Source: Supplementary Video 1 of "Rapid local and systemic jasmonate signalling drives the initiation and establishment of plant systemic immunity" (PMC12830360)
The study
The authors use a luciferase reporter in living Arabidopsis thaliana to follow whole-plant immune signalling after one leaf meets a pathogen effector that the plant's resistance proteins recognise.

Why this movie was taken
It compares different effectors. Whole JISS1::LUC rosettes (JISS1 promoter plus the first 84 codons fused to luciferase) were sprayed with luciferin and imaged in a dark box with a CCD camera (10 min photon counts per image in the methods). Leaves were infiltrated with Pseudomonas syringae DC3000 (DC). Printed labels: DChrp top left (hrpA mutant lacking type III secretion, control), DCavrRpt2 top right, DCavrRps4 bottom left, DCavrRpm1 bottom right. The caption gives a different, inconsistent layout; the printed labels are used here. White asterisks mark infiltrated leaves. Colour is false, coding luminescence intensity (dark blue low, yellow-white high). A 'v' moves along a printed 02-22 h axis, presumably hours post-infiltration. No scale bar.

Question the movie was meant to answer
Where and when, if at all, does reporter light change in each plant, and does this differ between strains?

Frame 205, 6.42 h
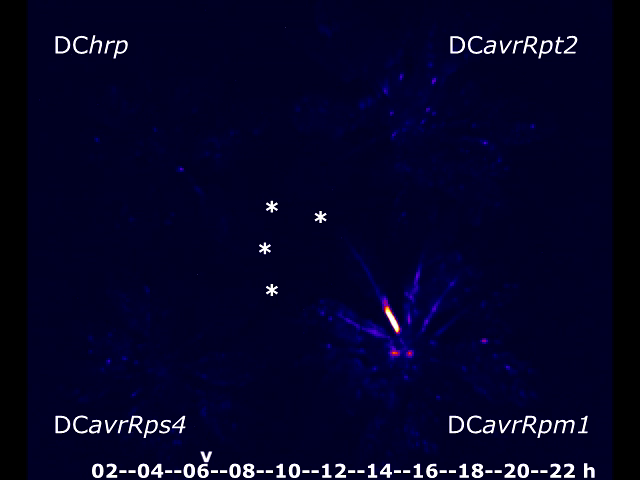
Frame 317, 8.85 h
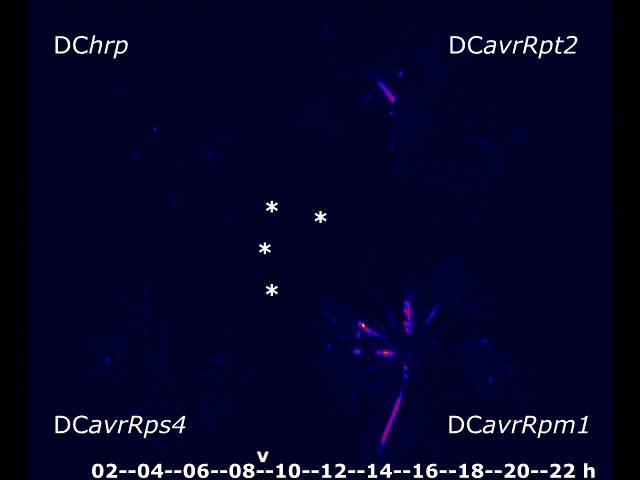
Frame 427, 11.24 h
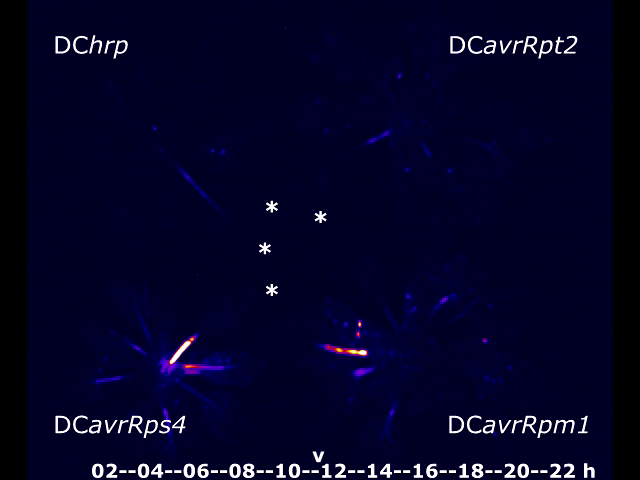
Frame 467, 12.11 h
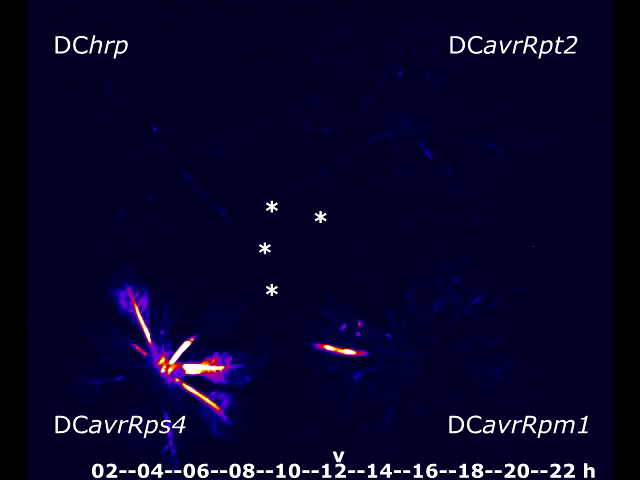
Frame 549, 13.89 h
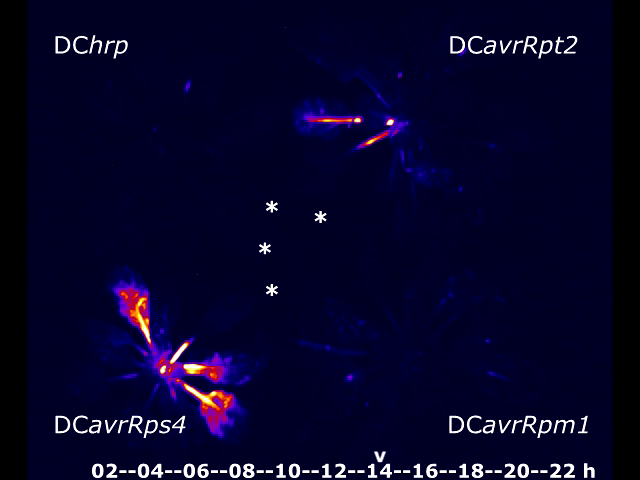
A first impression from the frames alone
The light zone moves slowly from the rosette centre out along one petiole over several hours. Frames: a focus at the rosette centre saturates near 7.4 h. By 8.5-9.1 h the light is a line a little farther out on the same axis. By 10.7-11.2 h the bright zone lies farther out, strongest at its inner end, and by 11.8-12.1 h it is a long, nearly even bar. The notes treat the central focus and the late surging leaf mostly as separate events; they may be one outward progression. Inference: this would be far slower than the first pulse, where neighbouring midribs lit within minutes to tens of minutes of the infiltrated petiole. Possible explanations are a second, slow carrier (phloem-borne or cell-to-cell), serial relay of promoter activity, or a developmental order of competence. Against it: neighbouring organs may overlap on that line, and leaf movement could expose hidden petiole.

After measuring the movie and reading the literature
Late light bands creep outward along leaf stalks
In the one avrRpm1 plant filmed, four of six late bands of reporter light moved slowly outward along leaf stalks or midribs hours after the fast immune flash, but the plant's published sister experiments show no late rise and another plant did something similar before its own response.

What could not be shown comes first. The reader's single wave, from the rosette centre out along one petiole, is two pieces with a dark break. The 5 px between them stay dark, the outer piece starts about an hour before the inner piece's trajectory predicts, and a faint patch beyond the gap brightens early. Nothing here tests a carrier, a cause, or a link to avrRpm1, and the four published avrRpm1 traces that run to 24 h (Ext. Data Fig. 5E) show no late rise.

What is seen is still orderly. A small spot moves outward from 6 to 10 h at about 6 px/h; a midrib then lights from inner to outer end between 11.2 and 12.1 h. That midrib had already lit at 4.1 h, with no resolvable order, and gone dark, so it responded twice. The bottom leaf, dark in the first pulse, lights from base to tip between 8.1 and 9.1 h over 64 px.

One rule applied to every plant gives the count. In the avrRpm1 plant, 4 of 6 late bands run outward, none inward and two show no clear order; the number of outward bands holds at three thresholds and with half-rise timing. Without the spot it is 3 of 5. The avrRpt2 plant has two bands before its own surge, one outward and one inward, so slow bands are not special to avrRpm1. The avrRps4 plant has none before its surge, and the control has none at the main threshold, only one weak midrib flash near 10.8 h.

The spot is the weakest case. Petioles were held by folded paperclips, and straight cut edges are visible from the first frame. Metal can hide or reflect light, and the spot stays on one row and is brightest together with a neighbouring petiole. The bottom leaf has no such break. Leaf drift was measurable in one leaf only, about 4 px inward, and weakly.

The paper describes the fast pulse. Its stills of this movie skip 5-13 h, and its curve follows another leaf, with a slight unremarked rise near 9-10 h. It does report electrical potentials peaking near 7 hpi in adjacent and 10 hpi in distal leaves; the overlap in time is a lead only. Slow reporter waves are known for Arabidopsis clock genes, but I found no late outward petiole bands after effector recognition.

With one plant per strain, the fair conclusion is narrow: late base-to-tip bands occurred in several leaves of this avrRpm1 plant. Raw counts, a map of clips and replicate plants would decide whether they belong to immunity.

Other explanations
(a) Focus and bar are different organs, or the focus is a highlight or aperture on hardware: 0.45 for the focus, 0.1 for the bottom leaf. For: petioles were held by folded paperclips; straight cut edges at x about 363 and 405 from frame 1; aligned spots at x about 360 and 407; dark breaks on lit petioles in Ext. Data Fig. 3A; the focus keeps to one row and is clipped at the same time as the vertical petiole, 7.25-7.6 h. That clips made these edges is inferred. Against: the focus keeps moving after that petiole fades.
(b) Leaf movement: 0.15. One leaf drifted about 4 px inward by 10 h at weak correlation (r 0.31-0.47); the other patches could not be registered reliably. Too small for 48-64 px fronts, but movement in the wave leaves themselves was not measured.
(c) Fixed tissue responding in base-to-tip order without a carrier: 0.35; not excluded.
(d) Late petiole activity unrelated to avrRpm1 (darkness, handling, time of night): 0.4. For: avrRpt2 has one outward and one inward band before its surge; DChrp has a weak flash, index 32 at 10.8 h; 0 of 4 published avrRpm1 traces rise late. Against: more and brighter late bands in the avrRpm1 plant (6 versus 2, 0 and 0 at the main threshold).
(e) Noise, splicing or compression: rejected; bands span many 10-min images and survive three thresholds. Rivals overlap; numbers do not sum to 1.

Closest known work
Nearest: PMC12830360 (opened), same reporter and movie; reports the fast pulse and later distal electrical potentials that it says mirror the reporter in space with delay. Left as new: late, base-to-tip reporter bands in this plant, including a second lighting of one midrib. PMC13491305 (opened, keyword passages): 2026 review showing this reporter leaving the infected leaf at 3.5 hpi and reaching systemic tissue at 4.5-5.5 hpi; no second phase in the passages read. PMC5988422 (opened, keyword passages): slow spatial waves of clock genes in Arabidopsis seedlings, also with luciferase, and cites earlier leaf waves; same kind of slow reporter wave, but circadian, over days, in other tissues. PMC6218591 (search abstract only): wound jasmonates leaf by leaf, no waves. Seven searches found no report of late outward petiole bands after effector recognition; this covers open papers only.

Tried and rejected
One unbroken wave: not shown. avrRpm1-specific outward bands: not supported; avrRpt2 shows one before its surge, which my first report missed. Upper-right leaf as a case: dropped, rho 0.36 under the uniform rule. Left leaf: a spot moved about 3 px from 7.6 to 8.9 h and then fell back, so not counted. Leaf registration mostly failed. Three hand-drawn lines (hrp, avrRpt2 bar2, avrRps4 W) missed their targets; replaced by component detection. The scan found no hrp band at the main threshold, so it is less sensitive to weak control signals. No absolute speed: no scale bar.

